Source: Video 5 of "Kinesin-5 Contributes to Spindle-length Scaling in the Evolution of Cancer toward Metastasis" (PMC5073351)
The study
The authors compare two human lung adenocarcinoma lines from one parental line, CL1-0 (least metastatic) and CL1-5 (most metastatic, obtained by repeated selection for invasion in culture). They study spindle shape, spindle dynamics and cell migration.

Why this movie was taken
It is the CL1-5 example of a live mitotic cell, described as at prometaphase; Video 4 is the CL1-0 counterpart. No drug treatment is mentioned. The colours are not stated for this movie; from the methods, green is most likely stably expressed GFP-tubulin (microtubules) and blue DNA stained with Hoechst 33342. Single panel, live fluorescence, probably on a DeltaVision Core microscope. The printed clock runs from 0 to about 61 min over 63 frames, about 1 min apart. Scale bar 25 µm. Whether frames are projections or single planes is not stated.

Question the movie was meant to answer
How do the spindle and chromosomes of a CL1-5 cell behave over time during mitosis, and how long do the steps take?

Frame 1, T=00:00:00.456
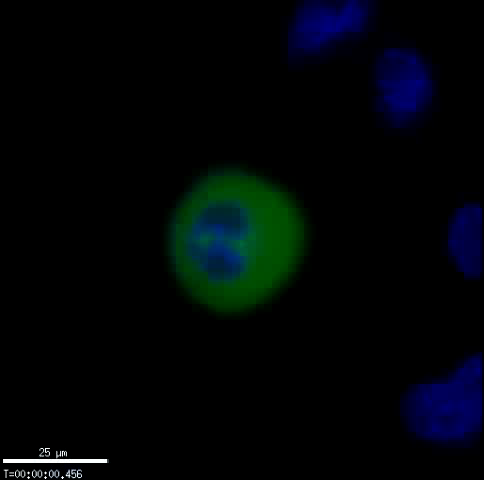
The system is a CL1-5 lung adenocarcinoma cell dividing among interphase neighbours, whose nuclei carry Hoechst but no visible GFP-tubulin, probably because their expression is too low to register. In mitosis, cells generally round up, the nuclear envelope breaks down, and two centrosomes organise dynamic microtubules into a bipolar spindle. Kinetochores capture these microtubules, motors and microtubule turnover bring the chromosomes to the equator, and the spindle checkpoint holds back anaphase until all are attached. The movie asks how spindle and chromosomes go through these steps in this highly metastatic line, and how long each step takes.

The cell is entering mitosis, probably in late prophase. It has rounded to about 33 µm across, and most of its tubulin is still spread through the cytoplasm. Two faint tubulin foci, 8–9 µm apart, flank the middle of the DNA and are probably the separated centrosomes. On either side of the line joining them lie two smooth-edged lobes with only about 40–45% of the cytoplasmic tubulin signal, as expected if a nuclear envelope still keeps tubulin out. The DNA itself is one continuous mass about 20 µm long, brightest between the foci, as if the centrosomes indent or fold an intact nucleus. Individual chromosomes are not resolved, so the stage stays a probable one. The nucleus sits off-centre in the cell.

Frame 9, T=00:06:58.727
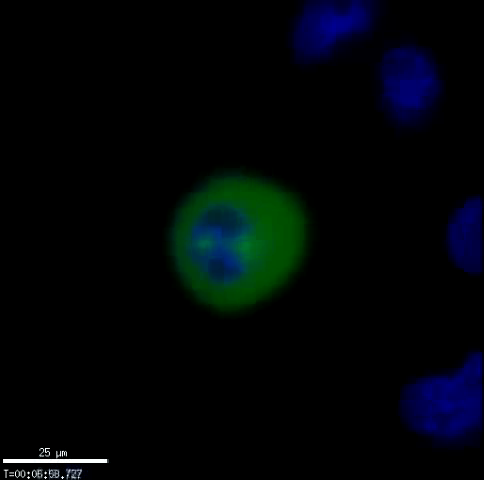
The cell's two centrosomes are gathering microtubules while the nucleus still shuts tubulin out, so it is probably still in late prophase after about 7 min. Both GFP-tubulin foci have gradually become brighter and broader, most clearly the one facing the larger cytoplasmic side. This supports reading them as the future spindle poles, and probably reflects centrosomes nucleating more microtubules from the large soluble tubulin pool, though a small focus shift could contribute. They lie about 9–10 µm apart, only about 1 µm further than at the start.

The two lobes beside them remain as dark for tubulin as before, and the DNA keeps its size of about 20 µm, still continuous and brightest between the foci. Neither the barrier nor the chromatin has visibly changed, so it is the centrosomes, rather than kinetochore attachments, that are driving microtubule growth at this stage. The nucleus remains off-centre.

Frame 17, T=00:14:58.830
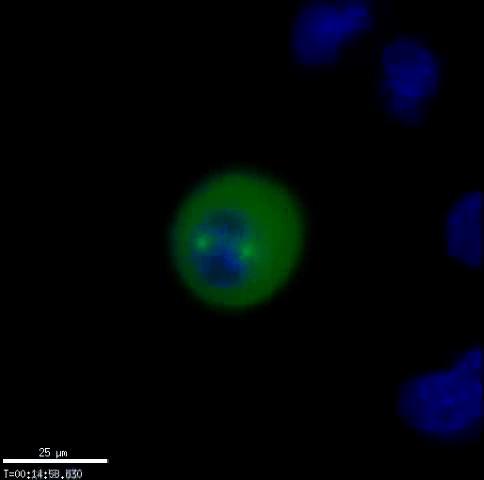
The two centrosomes are becoming sharply focused microtubule organisers, while the nucleus still excludes tubulin after 15 min. GFP-tubulin at each future pole has condensed from a diffuse haze into a compact, brighter spot. The pole facing the nearer cell edge sharpened first, then its partner, though focus drift could explain part of this order. Centrosome maturation, which recruits γ-tubulin and boosts nucleation, together with dynein and NuMA gathering minus ends, would produce such foci. The poles have moved only slightly apart, to about 11 µm, and their axis has tilted a little.

No distinct fibres or plate join the poles, and both lobes keep smooth borders. One stays at about 35% of the cytoplasmic tubulin signal, while the other has risen from about 45% to 55%, perhaps through focus or a slight leak. The nuclear envelope is therefore probably still mostly intact in late prophase, with the centrosomes indenting the nucleus. A clear entry of tubulin into both lobes would mark its breakdown.

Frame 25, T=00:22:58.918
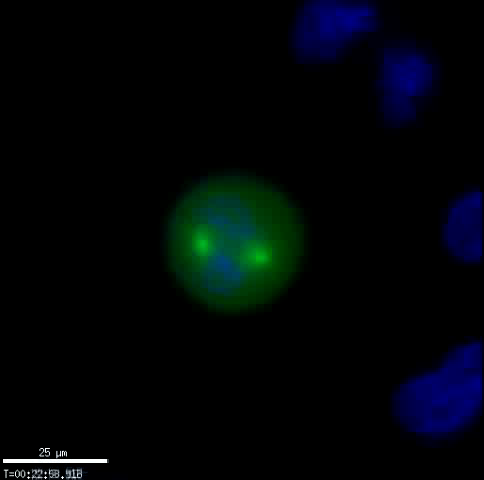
The cell has probably just lost its nuclear envelope barrier and entered prometaphase. Until about 18 min both lobes stayed poor in GFP-tubulin; between about 19 and 22 min tubulin filled them, beginning between the poles and in one lobe before the other, until the signal matched or exceeded that of the cytoplasm. Entry of free GFP-tubulin is also used to date envelope breakdown in other human cells [PMC13258745]. Chromosomes shifting out of focus could contribute, but would not explain such a complete filling. The DNA at the same time spread slightly, from about 20 to 23 µm across the pole axis, as if released from its container.

Over the same minutes the poles brightened and broadened strongly while cytoplasmic tubulin dimmed. Total GFP in the cell changed by only about 2%, so this is mainly redistribution, by polymerisation at the poles and spread into the former nuclear space, rather than bleaching. The poles separated from about 11 to 14 µm, mainly as one moved into the larger cytoplasmic side. Kinesin-5 sliding antiparallel microtubules apart, or dynein pulling on astral ones, could drive this. The chromosomes still flank the axis, without a plate.

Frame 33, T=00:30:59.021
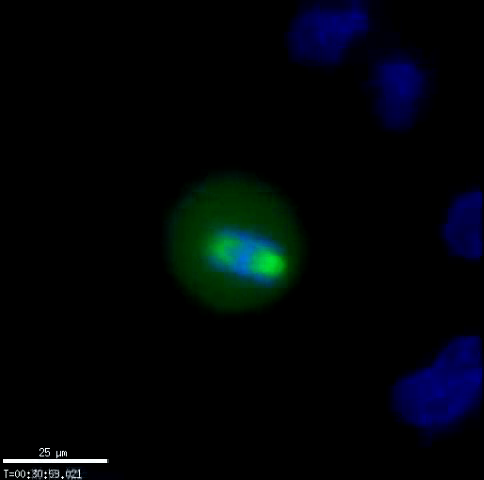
The cell is now in clear prometaphase: its chromosomes have been gathered around a compact bipolar spindle. Most of this happened quickly, around 23–26 min, when the dispersed DNA, about 23 µm across the pole axis, shrank to about 15 µm and became two bright Hoechst bands hugging the spindle. Dynein-driven capture at kinetochores probably pulled chromosomes in. In some human lines a contracting actomyosin network left around the nucleus also pushes them inward, even without microtubules [PMC13258745]; whether CL1-5 forms one is unknown.

The pole foci also approached each other, from about 14 to 11–12 µm by 25–26 min. Spindles of other human cells likewise shorten after envelope breakdown [PMC13258745]. Newly attached kinetochores pulling the poles inward could explain this, though axis tilt might contribute. The brightest points then kept that spacing, while the whole tubulin-rich spindle measured 16–18 µm end to end, with broad half-spindles and dimmer cytoplasm, consistent with further polymerisation. From about 27 min the spindle shifted some 4 µm toward one cell edge, perhaps pulled by cortical dynein, and the leading half became brighter.

Chromatin now crosses between the poles, but still flanks them, so congression is incomplete.

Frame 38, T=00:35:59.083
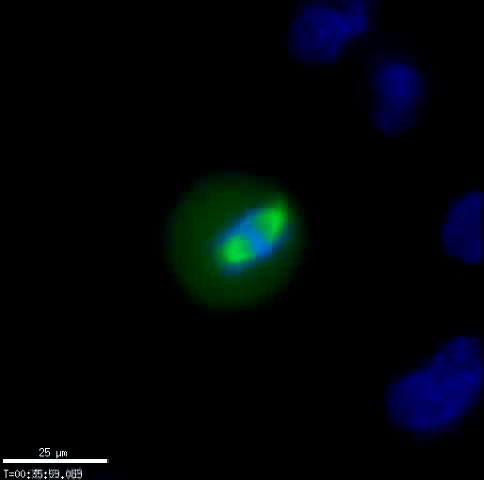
The spindle is swinging round as a unit while its chromosomes continue to congress. Its axis turned nearly 60° in five minutes: slowly at first, with a fast step of roughly 25–30° between about 34 and 35 min, then a slower finish. The inner pole moved little, while the pole near the cell edge swept about 10 µm along it. The poles stayed about 11 µm apart and the chromatin turned with them, so this is rotation of an intact spindle. Cortical dynein pulling on astral microtubules is a likely cause; GFP-tubulin now tapers from the outer pole toward the nearby cortex, though individual asters are not resolved.

Hoechst-stained chromatin now forms a clearer bar across the midzone between two similarly bright half-spindles, the inner one having strengthened, perhaps partly through levelling into focus. Chromatin still runs along both sides toward the poles, so the plate is incomplete and this remains late prometaphase. No sister separation is visible.

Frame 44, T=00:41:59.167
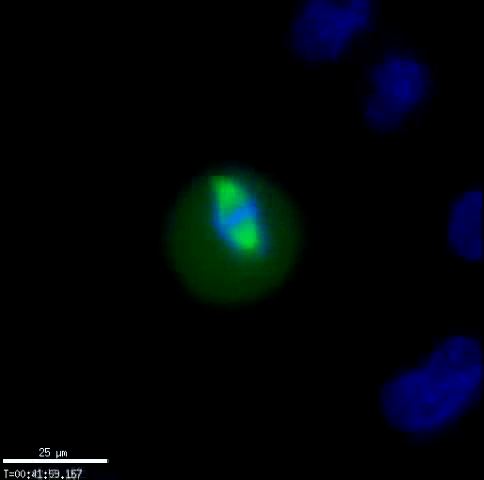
The spindle keeps swinging round beneath the cortex while the checkpoint apparently still withholds anaphase. It turned roughly another 70° in six minutes, in steps: about 30° in the first minute, then slowing almost to a halt by 39–40 min, then about 25° more. The outer pole swept some 15 µm along the cell edge and now lies almost against it, while the inner pole moved only a few micrometres. Uneven dynein pulling on astral microtubules, anchored through LGN–NuMA in other cells, would explain both the pauses and the eccentric position. Turning of the whole rounded cell is less likely for the fast first step, because the slightly irregular cell outline stayed largely in place while the spindle swung.

The poles stay about 11–13 µm apart, so spindle length is nearly steady. Hoechst-stained chromosomes form a more distinct bar across the midzone, but some chromatin still lines the spindle flanks. Congression is therefore advanced but not visibly complete, some 16 min after the chromosomes were drawn in.

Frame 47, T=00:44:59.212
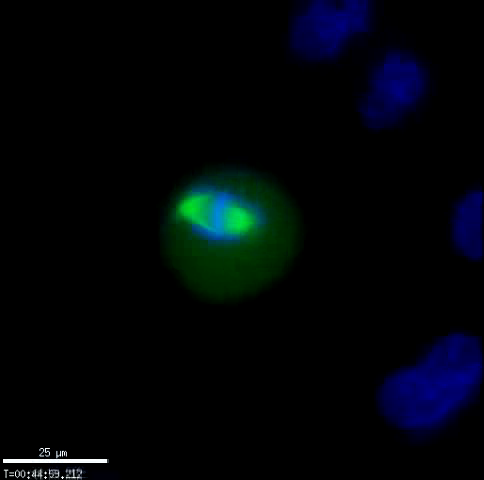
The spindle is still being turned beneath the cortex and has not settled on a division axis, while the checkpoint probably still holds back anaphase. Its axis rotated about another 50° in three minutes, fastest in the middle minute (roughly 25°). Summed since 31 min, it has turned about 180°. The outer pole travelled some 9–10 µm along the cell edge. The inner pole now also shifted, by about 5 µm, so the spindle moved sideways as well as pivoting. Cortical dynein pulling unevenly on astral microtubules remains the likeliest motor, though rolling of the whole cell is still not excluded.

The chromosomes turned with the microtubules, and the poles did not move apart, so there is no anaphase elongation. Hoechst-stained chromatin forms a single bar across the midzone, without sister separation, but some still lines the flanks and fringes the inner pole. Those may be unaligned chromosomes, about 19 min after spindle capture, or out-of-focus parts of a plate seen obliquely.

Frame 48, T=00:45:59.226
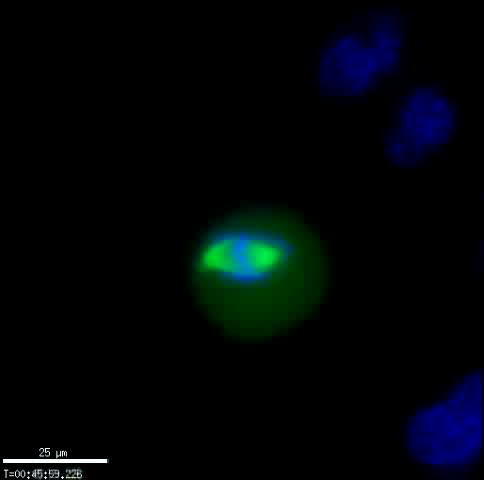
The spindle is still turning beneath the cortex, but more slowly, and the cell remains short of anaphase. Relative to the cell, its axis rotated only about 15° in this minute. The outer pole slid some 2–3 µm along the edge and the inner pole shifted by about 1 µm. The cell itself did not migrate: neighbouring nuclei moved by nearly the same amount, so the field was displaced. The slowdown could mean that cortical dynein pulls are coming closer to balance, but earlier pauses were followed by renewed turning, so one slow minute does not show that the axis has settled.

The poles remain about 12 µm apart, and Hoechst-stained chromatin still forms one midzone bar without sister separation. Chromatin along the flanks and beyond the inner pole turned with the spindle, which suggests that it is held there, probably as chromosomes still to congress, though an obliquely viewed plate is not excluded. Unattached kinetochores among them could be sustaining the checkpoint.

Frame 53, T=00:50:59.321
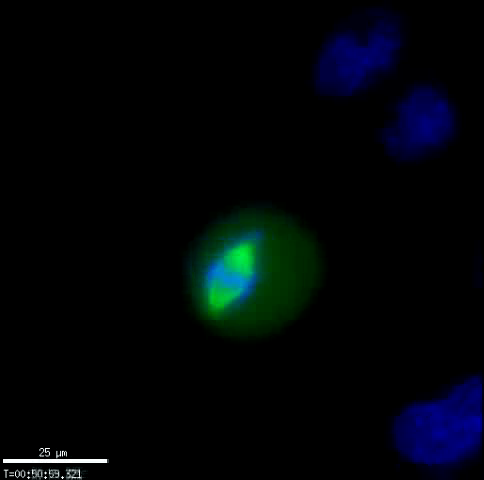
The spindle is still being swung beneath the cortex and the cell remains short of anaphase, so last minute's slowdown was only a pause. Its axis turned a net 60° or so in five minutes: about 30° in the first minute, a few minutes of hesitation with perhaps a slight backward swing, then another 25–30° in the last minute. The outer pole travelled roughly 12 µm along the cell edge and the inner pole about 5 µm, leaving the spindle off-centre. Such stalling and restarting fits competing cortical dynein pulls on the two asters, with neither side winning for long. Turning of the whole cell is less likely, since its outline stayed largely in place during both fast steps.

Pole spacing is steady, and the Hoechst-stained midzone bar is no narrower than before, without sister separation. Chromatin still lines the flanks and extends past the inner pole, turning with it throughout. This is more easily explained by chromosomes held near that pole than by an oblique plate alone. In other cells such polar chromosomes need the motor CENP-E to congress [PMC9101661]; here they probably sustain the checkpoint, some 25 min after capture.

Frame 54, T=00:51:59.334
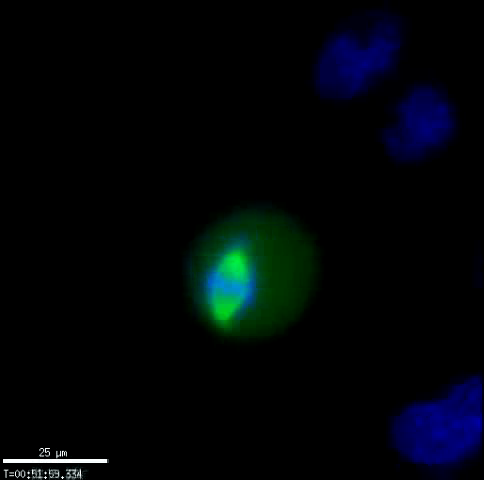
The spindle is still turning, but at about half the pace of the previous minute, and the cell has not entered anaphase. Its axis rotated roughly 15°. This time both poles moved by similar amounts, about 3 µm each, so the spindle pivoted near its middle rather than around the inner pole. It also shifted about 2 µm toward the cortex beside the outer pole, while neighbouring nuclei barely moved. The spindle now lies more nearly parallel to the closest stretch of cell edge, as if cortical dynein were pulling both asters, though rolling or tilting of the rounded cell could look the same.

Spindle length is steady, and the Hoechst-stained bar still spans the midzone without sister separation. Chromatin still lines both flanks, but the extension past the inner pole is fainter and more diffuse. Those chromosomes may be starting to congress, but a focus shift could also dim them, so one minute does not show that the checkpoint is close to being satisfied.

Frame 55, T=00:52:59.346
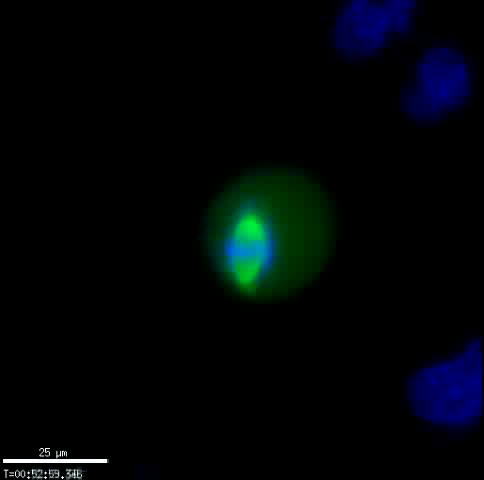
The spindle has nearly stopped turning, and the cell is still held before anaphase, about 27 min after its microtubules captured the chromosomes. Relative to the cell, its axis rotated only about 10°, with each pole moving roughly 1 µm in opposite directions, so it again pivoted about its middle. The cell did not migrate, because neighbouring nuclei were displaced by almost the same 10 µm. Cortical dynein pulls on the two asters may be closer to balance, but earlier pauses ended in renewed swinging.

The poles stay 11–12 µm apart. Hoechst-stained chromatin forms a bar straight across the midzone, and the faint extension past the inner pole has lost nearly half its signal, while neighbouring nuclei stayed about as bright. Polar chromosomes may be starting to congress, though a slight tilt or focus change could do the same. Both flanks are lined about as much as a minute ago. Alignment therefore looks incomplete, and chromosomes there could still be sustaining the checkpoint.

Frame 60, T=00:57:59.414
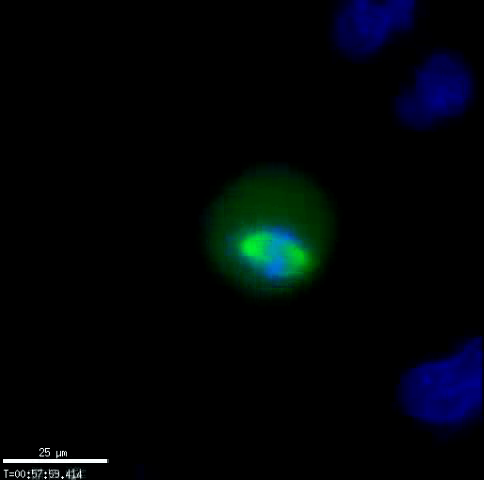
The spindle has resumed turning and the cell is still short of anaphase, so the last slowdown was again only a pause. Its axis rotated a net 80° or so in five minutes: about 30° in the first, almost none or slightly backward for two, then roughly 20–30° in each of the last two. The outer pole travelled about 14 µm near the cell edge and the inner pole about 6 µm, while the cell stayed in place. The turns now add up to about a full circle since 31 min. A lasting cortical cue would be expected to capture the axis by now, so shifting dynein pulls seem likelier. Spinning of the whole cell is less likely, because its slightly irregular outline stayed largely in place during the fast steps; tumbling should have shortened the spindle in view, which it has done only slightly.

Pole spacing is about 11 µm. The Hoechst-stained bar still spans the midzone but has become kinked, with its two halves offset, as a tilted or buckled plate might look; there are no separated sister sets. Chromatin on the side away from the near cortex extends toward the outer pole, and a faint patch persists beyond the inner pole. These probable uncongressed chromosomes may be sustaining the checkpoint, some 32 min after capture.

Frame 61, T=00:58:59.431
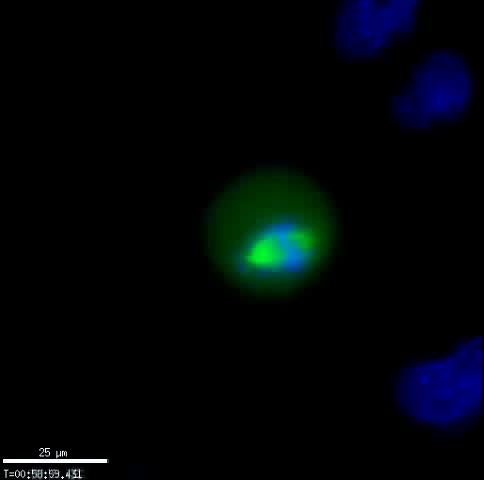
The spindle keeps turning at least as fast as in the previous two minutes, and the cell has still not entered anaphase, about 33 min after chromosome capture. Its axis rotated about another 35°; the outer pole moved about 4 µm and the inner pole about 3 µm, while the cell and its neighbours stayed almost in place. This sustained swing gives no sign of a settled division axis, and still fits unbalanced cortical dynein pulls.

The spindle also seems to have tipped out of the viewing plane. GFP-tubulin is now brighter in the inner half-spindle and weaker in the outer one, the outer end appears withdrawn from the cell edge, the whole spindle looks slightly shorter, at about 16 µm end to end, and the unsplit Hoechst bar lies closer to the outer pole. Because these changes came together with the turn, tilt is likelier than loss of microtubules on one side. Chromatin on the flank away from the near cortex now reaches toward the inner pole, and the faint patch beyond that pole turned with it. Congression still looks incomplete, so unaligned chromosomes may be keeping the checkpoint active.

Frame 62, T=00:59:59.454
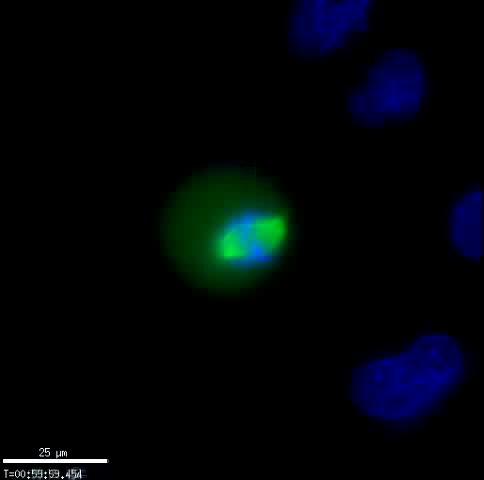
The spindle has nearly stopped turning and has levelled back into view, with the cell still short of anaphase about 34 min after chromosome capture. Relative to the cell, its axis rotated only about 5°, but both poles shifted some 4 µm toward the outer pole's side. This brings the outer end back to within 2–3 µm of the cell edge, about where it lay before the last minute. The shift is therefore largely a return from the tilted position rather than a new pull, though cortical dynein reeling in the outer aster could be what levels it. Neighbouring nuclei were displaced with the cell, by about 11 µm, so the cell did not migrate.

GFP-tubulin is again similarly bright in both half-spindles, spindle length has recovered to about 17 µm, and the unsplit Hoechst bar is back near the middle, though kinked. This quick recovery supports the earlier reading of a tilt rather than microtubule loss. The faint chromatin beyond the inner pole is no longer distinct, perhaps through congression or focus, but some still lines the flanks. Alignment therefore remains uncertain, and the checkpoint is probably still active.

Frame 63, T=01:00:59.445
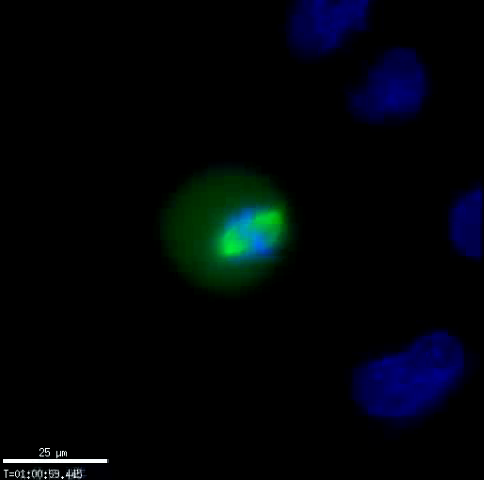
The spindle has nearly paused again, and the cell still has not entered anaphase about 35 min after chromosome capture. Its axis turned only about 5–9°, mostly because the outer pole slid some 2 µm along the cell edge while the inner pole moved less than 1 µm. Earlier pauses ended in renewed swinging, so this need not be a settled axis.

Spindle length is steady, and the Hoechst-stained bar crosses the midzone kinked but without sister separation. Both flanks remain lined, so congression is still uncertain.

As the recording nears its end, it therefore gives only a minimum: roughly 39–42 min since probable envelope breakdown without anaphase. The companion CL1-0 cell needed about 83 min from loss of tubulin exclusion to anaphase, so this wait is not unusually long for these cells and need not mean a defective checkpoint. Hoechst and light exposure could slow mitosis in both.

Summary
This rounded CL1-5 cell's centrosomes organised a bipolar spindle, and its chromosomes were drawn toward the equator, with no anaphase by 61 min. From 0 to about 18 min the nucleus excluded GFP-tubulin while two poles brightened beside it, so the cell was probably in late prophase with its envelope still a barrier. Tubulin entered the DNA region at 19–22 min, suggesting envelope breakdown. At 23–26 min the chromosomes were gathered into compact bands around the spindle, and the pole foci closed from about 14 to 11–12 µm. Cytoplasmic tubulin dimmed as the spindle brightened, while total GFP stayed within about 5%, so tubulin was redistributed rather than bleached. The spindle then kept about 11–13 µm between its brightest points, 16–19 µm end to end, and lay off-centre, while its axis turned in bursts, just over a full circle from 31 to 61 min. Over the movie the cell outline shrank slowly from about 33 to 29 µm, perhaps through continued rounding. A midzone bar of chromosomes formed, but chromatin still lined the flanks. The spindle checkpoint probably held back anaphase, though its activity was not measured.

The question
Partly. The frames at 19–26 min show the apparent breakdown and gathering of chromosomes, which took about 3–7 min. Those from 31 to 61 min show slow, incomplete-looking congression, the share of DNA away from the plate falling from about 0.4 to 0.3, and a spindle that rotates without lengthening. Late prophase lasted at least 18 min, because recording began within it. From probable breakdown to the last frame is 39–42 min, which is only a minimum for prometaphase plus metaphase. Entry into metaphase cannot be timed, since an oblique plate could resemble unaligned chromosomes. Anaphase and cytokinesis are not recorded. The companion CL1-0 cell took about 83 min from loss of tubulin exclusion to anaphase, so this cell was not visibly slower. One cell per line cannot show what is typical of either.

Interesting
First, the spindle turned about 400°, almost entirely in one direction, with the same pole near the cortex, whereas the CL1-0 plate, once formed, only rocked within about 35°. It could mean unbalanced cortical dynein pulling without a stable orientation cue. Whole-cell spinning is less likely, because the cell outline mostly did not turn with the spindle, but the outline is nearly round. I am confident of the apparent turn, but not of its cause. A membrane marker or surface beads, with 3D imaging, would expose spinning; LGN or NuMA depletion would test cortical pulling.

Second, chromatin persisted along the flanks, and until about 59 min beyond the inner pole, turning with the spindle. It could be attached, uncongressed chromosomes sustaining the checkpoint. I am moderately unsure, because tilt, which showed clearly at 59 min, could mimic it. Kinetochore and Mad2 markers in 3D, and CENP-E inhibition, would test this.

Third, the poles approached by about 2 µm as chromosomes were gathered. Spindles of other human cells also shorten after envelope breakdown [PMC13258745]. New kinetochore attachments may pull the poles inward against kinesin-5. I am moderately confident of the shortening, less so of the cause. Measuring 3D pole distance in many cells, with and without Ndc80 depletion, would test it.

